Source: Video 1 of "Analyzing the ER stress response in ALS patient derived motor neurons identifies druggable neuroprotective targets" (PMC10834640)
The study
The authors make spinal motor neuron cultures from human induced pluripotent stem cells (healthy and ALS patient lines) and expose them to drugs that cause endoplasmic reticulum (ER) stress, thapsigargin or tunicamycin, to study the response of motor neurons and of the other cells in the culture.

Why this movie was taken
It is one of three live-imaging files (Videos 1-3) of these cultures. The file has no caption. The set probably covers DMSO vehicle, thapsigargin and tunicamycin, and this first file is probably the DMSO control, but that is unsure. The line is probably the healthy 1016A. Label-free phase images, 10x objective, no fluorescent marker, so motor neurons cannot be told from other cells. Single panel, cropped from a stitched 4 x 4 tile image; tile seams may show. One image was taken before the medium change on day 6 after plating, then every 6 h for 48 h; the file has 10 frames. No clock or scale bar.

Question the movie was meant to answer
What happens to the cell bodies and their processes over about two days in this condition?

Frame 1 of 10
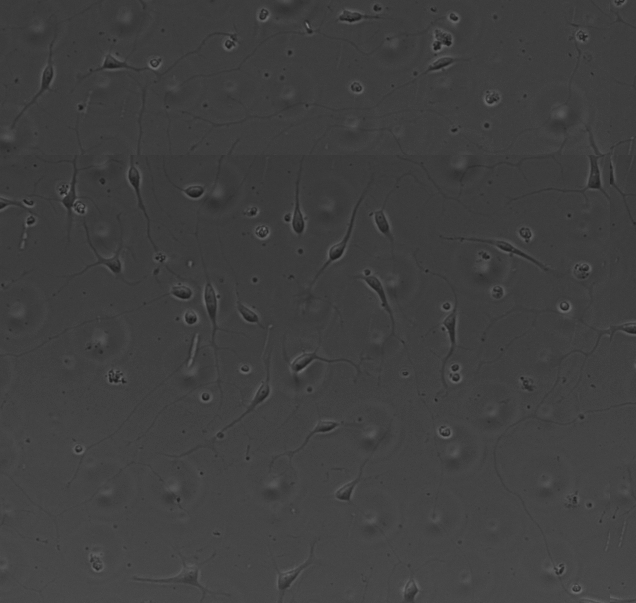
These human iPSC-derived neurons, six days after plating, are holding on to the substrate and maintaining processes many times longer than their cell bodies, which takes continuous microtubule-based transport and a steady supply of membrane and secreted proteins from the ER. The culture is sparse. Most somata are spindle-shaped or teardrop-shaped with one or two main processes, and a few are multipolar. Several show a visible nucleus and smooth outline, and thin neurites run between them, some branching or ending in fine tips, so most attached cells look intact. Without a marker, motor neurons cannot be separated from other neurons or progenitors; the stouter spindle cells could be either.

Scattered among them are small, round, granular or blebbed bodies, probably cells that died during dissociation, plating or early culture. This loss precedes the medium change, so it is baseline and cannot be blamed on treatment.

The study probes ER proteostasis: thapsigargin blocks SERCA and drains ER calcium, while tunicamycin blocks N-glycosylation. Either triggers the unfolded protein response, which can become pro-apoptotic if unresolved. This file is probably the DMSO control, though that is unconfirmed. The useful readouts are whether somata stay attached and whether neurites extend, retract or bead.

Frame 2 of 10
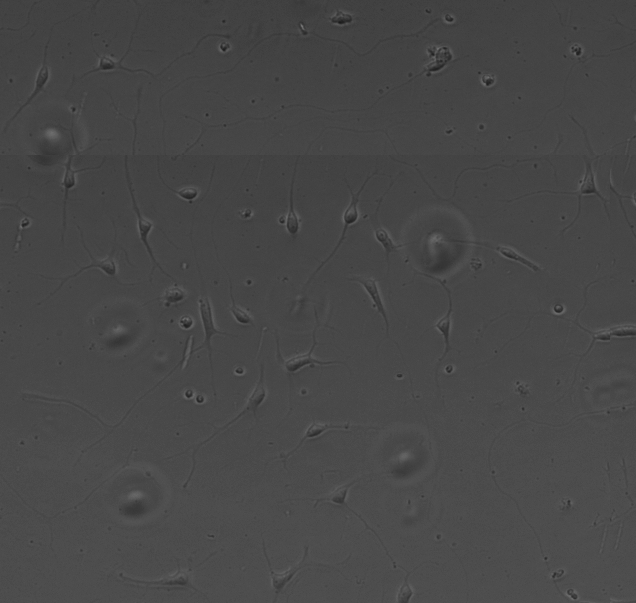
Most attached neurons are surviving the medium change and remodelling, not collapsing. One elongated cell near the centre has its compact soma more than a body length farther up its process, leaving a long thin one behind, and a spindle neuron at upper left has slid about two body lengths down its own. This resembles nucleokinesis, in which microtubule motors and actomyosin move the nucleus and cell body. Below the central cell, a multipolar neuron has raised a new branched process, probably through growth-cone advance, beside a sideways process it already had. Changes this large suggest that hours have passed, although the exact interval is uncertain.

Not every cell copes: left of centre, an oval soma has become granular and blebbed and its long neurite has thinned, consistent with degeneration. A cell near the top edge has also shortened and roughened. With so few cases, ordinary culture loss or handling could explain them, so they are not evidence of ER stress. Many of the round, blebbed bodies have disappeared, probably because the medium change washed away loosely attached dead cells; their loss should not be counted as new death.

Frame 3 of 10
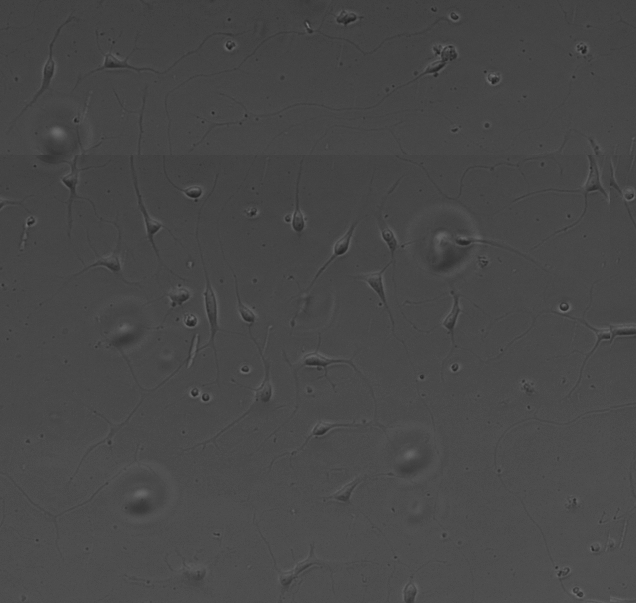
Surviving neurons are still building and steering processes over this interval of nominally 6 h, so membrane supply and cytoskeletal assembly appear to be keeping up. The multipolar neuron near the centre shows this best: it has dropped its raised branch, one process now curves down toward the neuron below, another trails farther away, and a short new branch has sprouted beneath its soma. Two neighbours have also put out processes toward adjacent cells. Contact alone does not show that synapses have formed.

Somata are moving too. The bipolar neuron above centre has come back down by more than a body length, reversing its earlier move, and another, to its right, has travelled about two body lengths, leaving a long process behind. Both fit the nucleokinesis suggested earlier, which probably means these cells are still immature and migratory.

The granular cell left of centre remains attached with short processes but is still blebbed. A cell near the lower left has become fainter and ragged, perhaps from degeneration or flattening. No widespread retraction or beading suggests toxicity so far.

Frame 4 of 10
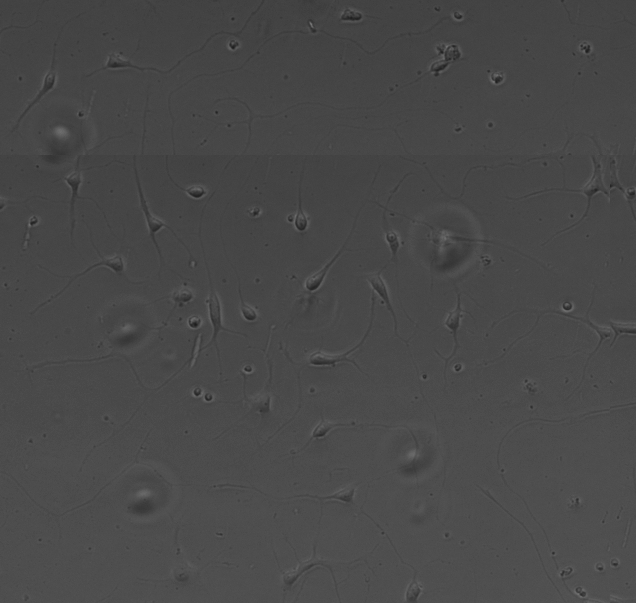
The neurons are exploring, extending some processes while withdrawing others, as expected when growth-cone actin and microtubules are stabilised in some branches and dismantled in others. The multipolar neuron near the centre no longer sends its long process down to the cell below. A thick process now curves up to the triangular neuron, with only a short branch pointing downward on that side, so the earlier contact was temporary. Retraction plus regrowth or swinging of the same process could explain this; the gap hides which. The neuron below has kept and lengthened its own process, and one near the bottom has sent a long neurite leftward.

The bipolar soma above centre has moved farther down, its leading process now mostly gone and a long one trailing, which further supports nucleokinesis. The neuron that was migrating to its right has passed beneath an opaque blur, leaving only its trailing process in view, so it is hidden, not lost. A cell left of centre has become flatter and fainter, its nucleus still visible. Such changes remain isolated, and growth elsewhere argues against culture-wide ER failure so far.

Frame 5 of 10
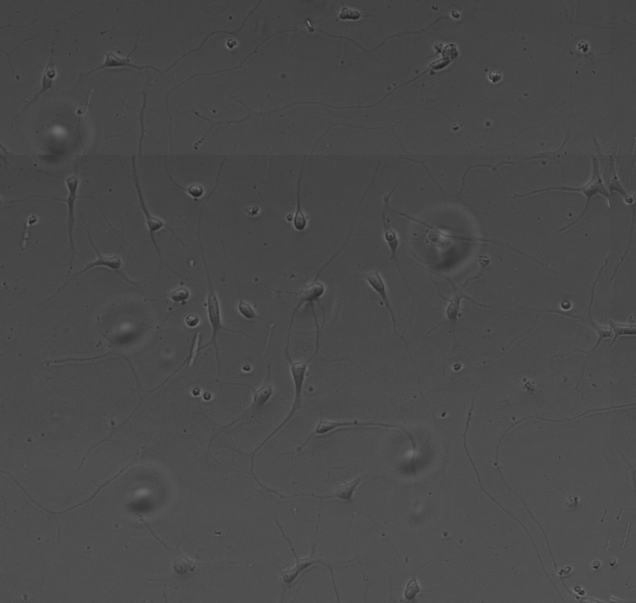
The neurons are switching which processes they favour, a sign that polarity is still plastic and the cytoskeleton can be redeployed. The multipolar neuron near the centre has turned to lie vertically: its thick process to the triangular neuron is gone, while a stout process now runs down where a thin one lay before. It reaches the neurite of the neuron near the bottom, whose distal part is no longer visible. Microtubules and membrane were probably redirected into the surviving branch.

The bipolar soma above has hardly moved and has sprouted several processes, two reaching down to or meeting those of the multipolar neuron, so it has probably paused migration. At right, one neuron has regrown short branches upward as its lower process thinned, and the tip of a long neurite below has advanced about three soma lengths.

The flattened cell left of centre has regained a distinct soma and processes, so its faintness was reversible over this interval. By contrast, a spindle neuron at upper left has shrunk around a bright round body, probably early death, though a dead cell settling on it would look similar. Large-scale toxicity is still not apparent.

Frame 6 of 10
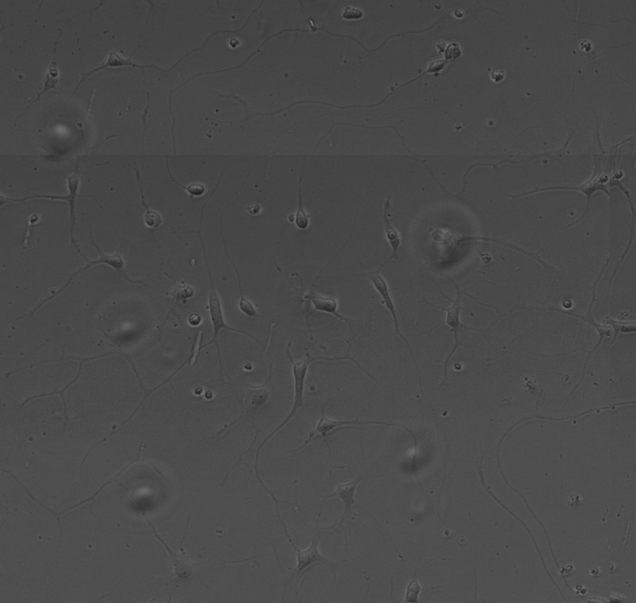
The neurons are dismantling one set of contacts while building others. Near the centre, the upper neuron has withdrawn the processes that reached its lower neighbour and turned sideways; debris-like remnants lie beside it. The lower neuron now sends a long, branched process to the side, and its downward neurite leads to the bottom neuron instead of bending toward the cell beside it. These links were therefore exploratory, probably lost as adhesions released and microtubules were withdrawn.

At far left, a neurite tip has split into long branches, and a neuron right of centre has lengthened its downward process, so membrane supply still supports growth. The long neurite at lower right, which had advanced, has now pulled back.

Some cells look worse: the spindle neuron that had slid down at upper left has rounded up, lost its lower process and kept an upper neurite that is now broken into segments, which fits degeneration of soma and neurite together. The oval cell below it, already granular, has blebbed further and is probably dying. The repeatedly flattening cell has spread thin again, nucleus still visible. Losses remain scattered, so toxicity cannot be inferred.

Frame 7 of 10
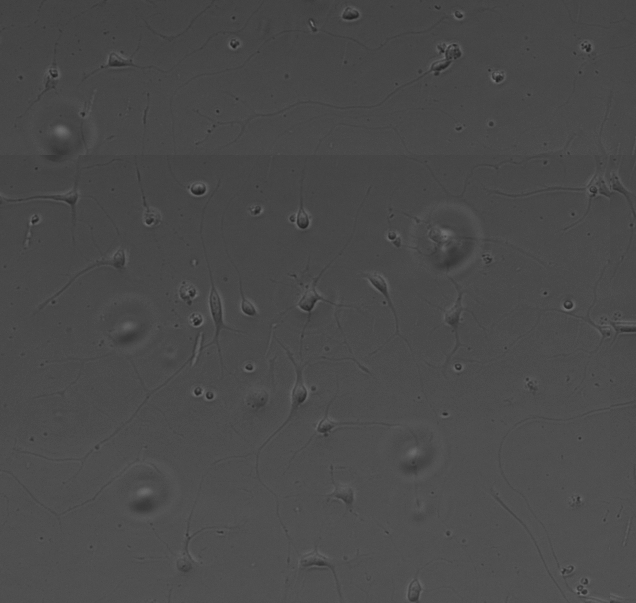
Surviving neurons are rebuilding links they had just dropped, so growth capacity persists even as individual cells die. The upper central neuron has become multipolar again: one process runs down to its lower neighbour, and another reaches far upward. The lower neuron's soma has slid about a body length down its main process, leaving a forked process behind. This fits nucleokinesis into an existing neurite, which has also gained a side branch.

Right of centre, one spindle neuron has collapsed into a small round body with a fragment beside it, probably death within this interval, by apoptosis or another route. The blebbed oval cell left of centre has rounded and lost its processes, supporting the earlier reading that it was dying. The repeatedly flattening cell is now a faint disc without clear processes, so its recovery is doubtful.

By contrast, a faint cell at lower left has a more compact soma and a long forked process. At far left, the split branches have thinned while the sister branch below has thickened and sent out a long new tip, so growth has switched branches rather than stopped. The neurite at lower right has pulled back further. Loss remains patchy, without culture-wide neurite collapse.

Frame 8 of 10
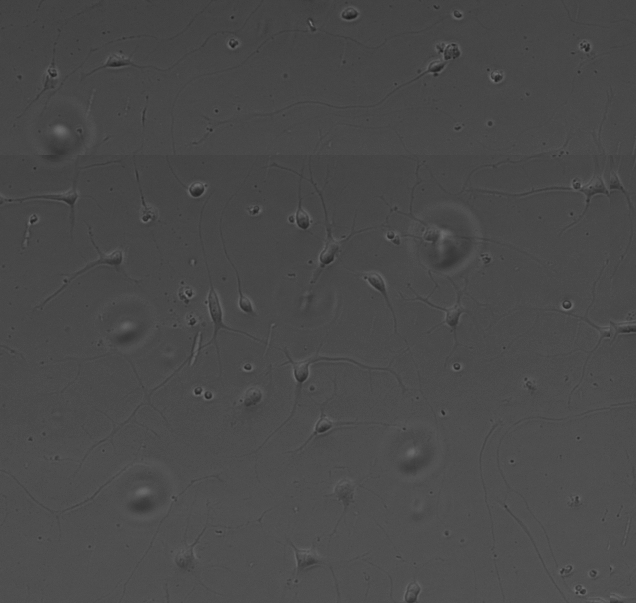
The central neurons are reversing course, so migration and polarity remain plastic late in the recording. The upper one has pulled its soma more than a body length up its ascending process, now stout and branched; its link to the lower neuron is gone and a short process trails behind. The lower soma has moved back up to its fork, undoing the previous interval's descent. Its side branch has thickened and lengthened into the dominant process, while the downward neurite has thinned and its distal part is no longer visible. Microtubules and membrane have probably been redirected into the favoured branch, with actomyosin and motors repositioning the nucleus.

Right of centre, one neuron has sprouted a branched process toward the spindle neuron, whose terminal fork has faded. At lower right, a second long neurite, at least five soma lengths, has grown up beside the one that retracted, so outgrowth is still fast in places.

The faint disc cell left of centre has regained a defined soma, but with granules at its edge and no clear processes. Near the bottom, the formerly triangular neuron has rounded into a granular, flattened body that keeps fine processes. Losses stay scattered.

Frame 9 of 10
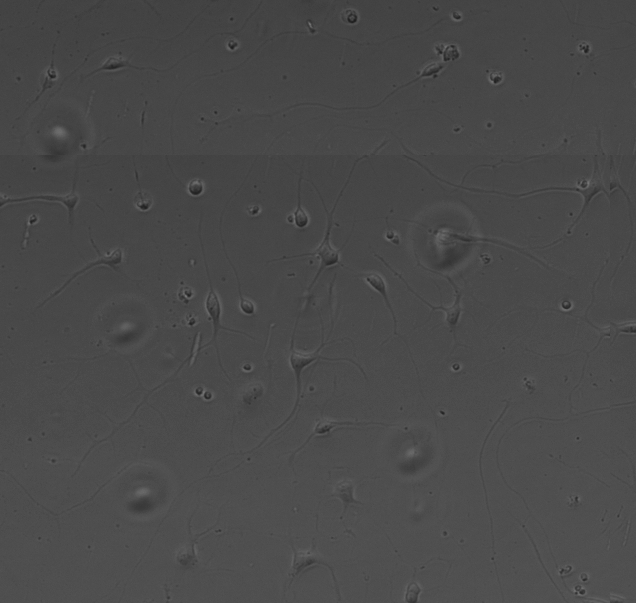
The two central neurons are reconnecting and redistributing growth among their branches, so the preference I saw last interval was temporary. The upper soma has stayed near its previous position but broadened into a star shape, with a new process to one side and another running down to meet ascending processes from the lower neuron. The lower neuron's side branch has thinned and shortened while its descending neurite has thickened and reaches much farther, probably as microtubules and membrane shift back into that branch.

At upper right, a multipolar neuron has extended its long process by about three soma lengths, onto the line of a thin neurite already lying there, so sustained outgrowth is still possible. A neuron right of centre has instead pruned its short branches and lengthened one.

The disc-like cell left of centre has flattened and faded again, leaving its fate open. Two compact cells have rounded further: the one at the top edge has contracted into a ring-like body without a visible process, probably dying, while the oval one at upper left keeps its long neurite, which makes death less certain. Culture-wide degeneration is still absent.

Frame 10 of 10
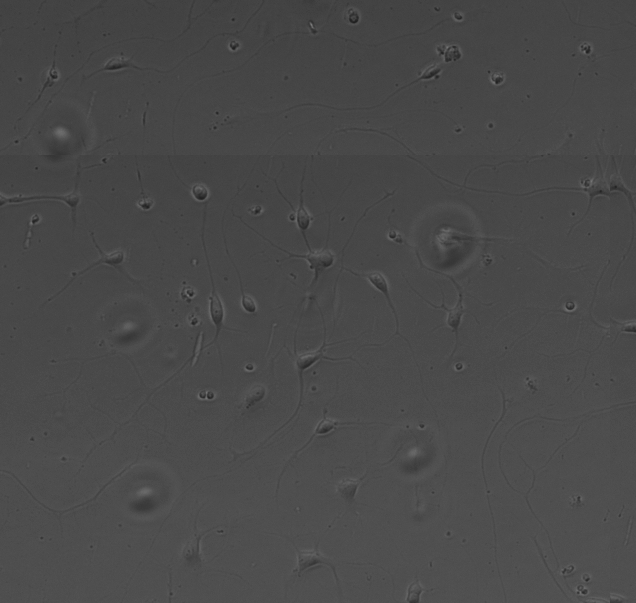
The neurons end the recording, nominally 48 h, still exchanging branches, so process growth and removal have stayed near balance. The star-shaped central neuron has lost its stout ascending link and extended a long process to one side. The spindle neuron beside it now meets a forked neurite whose upper arm ends in a splayed, growth-cone-like tip; this could be new outgrowth, or the ascending branch left behind after losing its connection. Above, the teardrop cell is now joined to the star-shaped soma by a short process that either cell could have made.

At upper right, the multipolar neuron's long process appears to have advanced about three more soma lengths, still along the older neurite. The neuron right of centre has shortened its long branch, and the lower central neuron's distal descending neurite has faded, probably through retraction or thinning. The flattening cell has regained an oval body beside granules but no processes, so it is probably unhealthy.

Scattered losses amid continued remodelling fit a vehicle control. In both companion movies of the set most cells have rounded or blebbed and their neurites have broken up by the last frame, so this culture is clearly the healthiest, though mild ER stress remains possible.

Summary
These iPSC-derived neurons mostly stay attached while continually reallocating membrane and cytoskeleton among their processes. Taking the pre-change image as frame 1 and frame 2 as nominal time zero, frame 3 is about 6 h and frame 10 about 48 h. The culture begins sparse but polarised, with dead cells already present before the medium change. Through 6-24 h, growth, retraction and soma movement continue, and contacts form and dissolve between intervals. An oval cell is blebbed from frame 2 and a spindle neuron at upper left shrinks by 18 h (frame 5); by 24 h (frame 6) another there has rounded with a broken neurite, and by 30 h (frame 7) a neuron right of centre has collapsed. From 36 to 48 h the central neurons move their somata, switch favoured branches and reconnect, a multipolar neuron at upper right greatly lengthens its process, and a cell at the top edge rounds. Branch turnover fits microtubule stabilisation and dismantling, and soma displacement fits nucleokinesis, though neither machinery is visible. Secretory supply evidently sustains outgrowth in survivors; ER state itself was not measured.

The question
Most cell bodies survive about two days: of roughly 26 attached cells in frame 2, about 18 still have an intact soma with processes in frame 10. The rest round, fragment or lose their processes, and one is hidden. Processes are remodelled rather than lost together (frames 3, 6, 8 and 10), and outgrowth is still strong at the end (frames 9-10). The companion movies give the contrast. In both, most cells round or bleb and neurites break into beads, already widely by frame 6. An automated trace of thin processes falls about 8% from frame 2 to frame 10 here, against about 56% and 49% there. This supports reading this file as the vehicle control and the other two as the ER stressors, although without captions the pattern is the only evidence, and mild stress here cannot be excluded. Six-hour gaps hide the route of each change, no death marker separates dying from merely rounded cells, and motor neurons cannot be distinguished.

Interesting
First, the upper-right neuron's process in frames 9-10 follows a path where a thin neurite already lay in frames 1-8, gaining about three soma lengths in each of the last two intervals. It may have grown along that neurite, as followers track pioneers elsewhere. Confidence is moderate, since the older neurite might instead have thickened or joined it. Sparse membrane labelling with imaging every 10 minutes, plus blocking L1CAM or NCAM, would test this.

Second, the central somata move back and forth along their processes (frames 1-4 and 6-8) and growth alternates between branches. This could mean polarity is not yet committed. In other cultured neurons, dynein-driven retrograde flow of the whole microtubule array keeps neurites fluctuating until it slows in the axon (PMC9635824); whether that acts here is a guess. Displacement is clear, its mechanism is not. Nuclear, centrosome and axon initial segment reporters, photoconvertible tubulin, and low-dose myosin II or dynein inhibition would test it.

Third, some somata round while keeping a long neurite, such as the teardrop cell at upper left (frames 8-10), whereas the spindle neuron beside it rounded as its neurite broke up (frames 6-10). The cell left of centre repeatedly flattens and recovers a soma, but without clear processes after frame 6. Rounding may be early degeneration or weakened adhesion; flattening may be stress or a non-neuronal phenotype. Confidence is low. Live caspase and membrane-integrity dyes, an HB9 reporter and end-point staining would separate these.

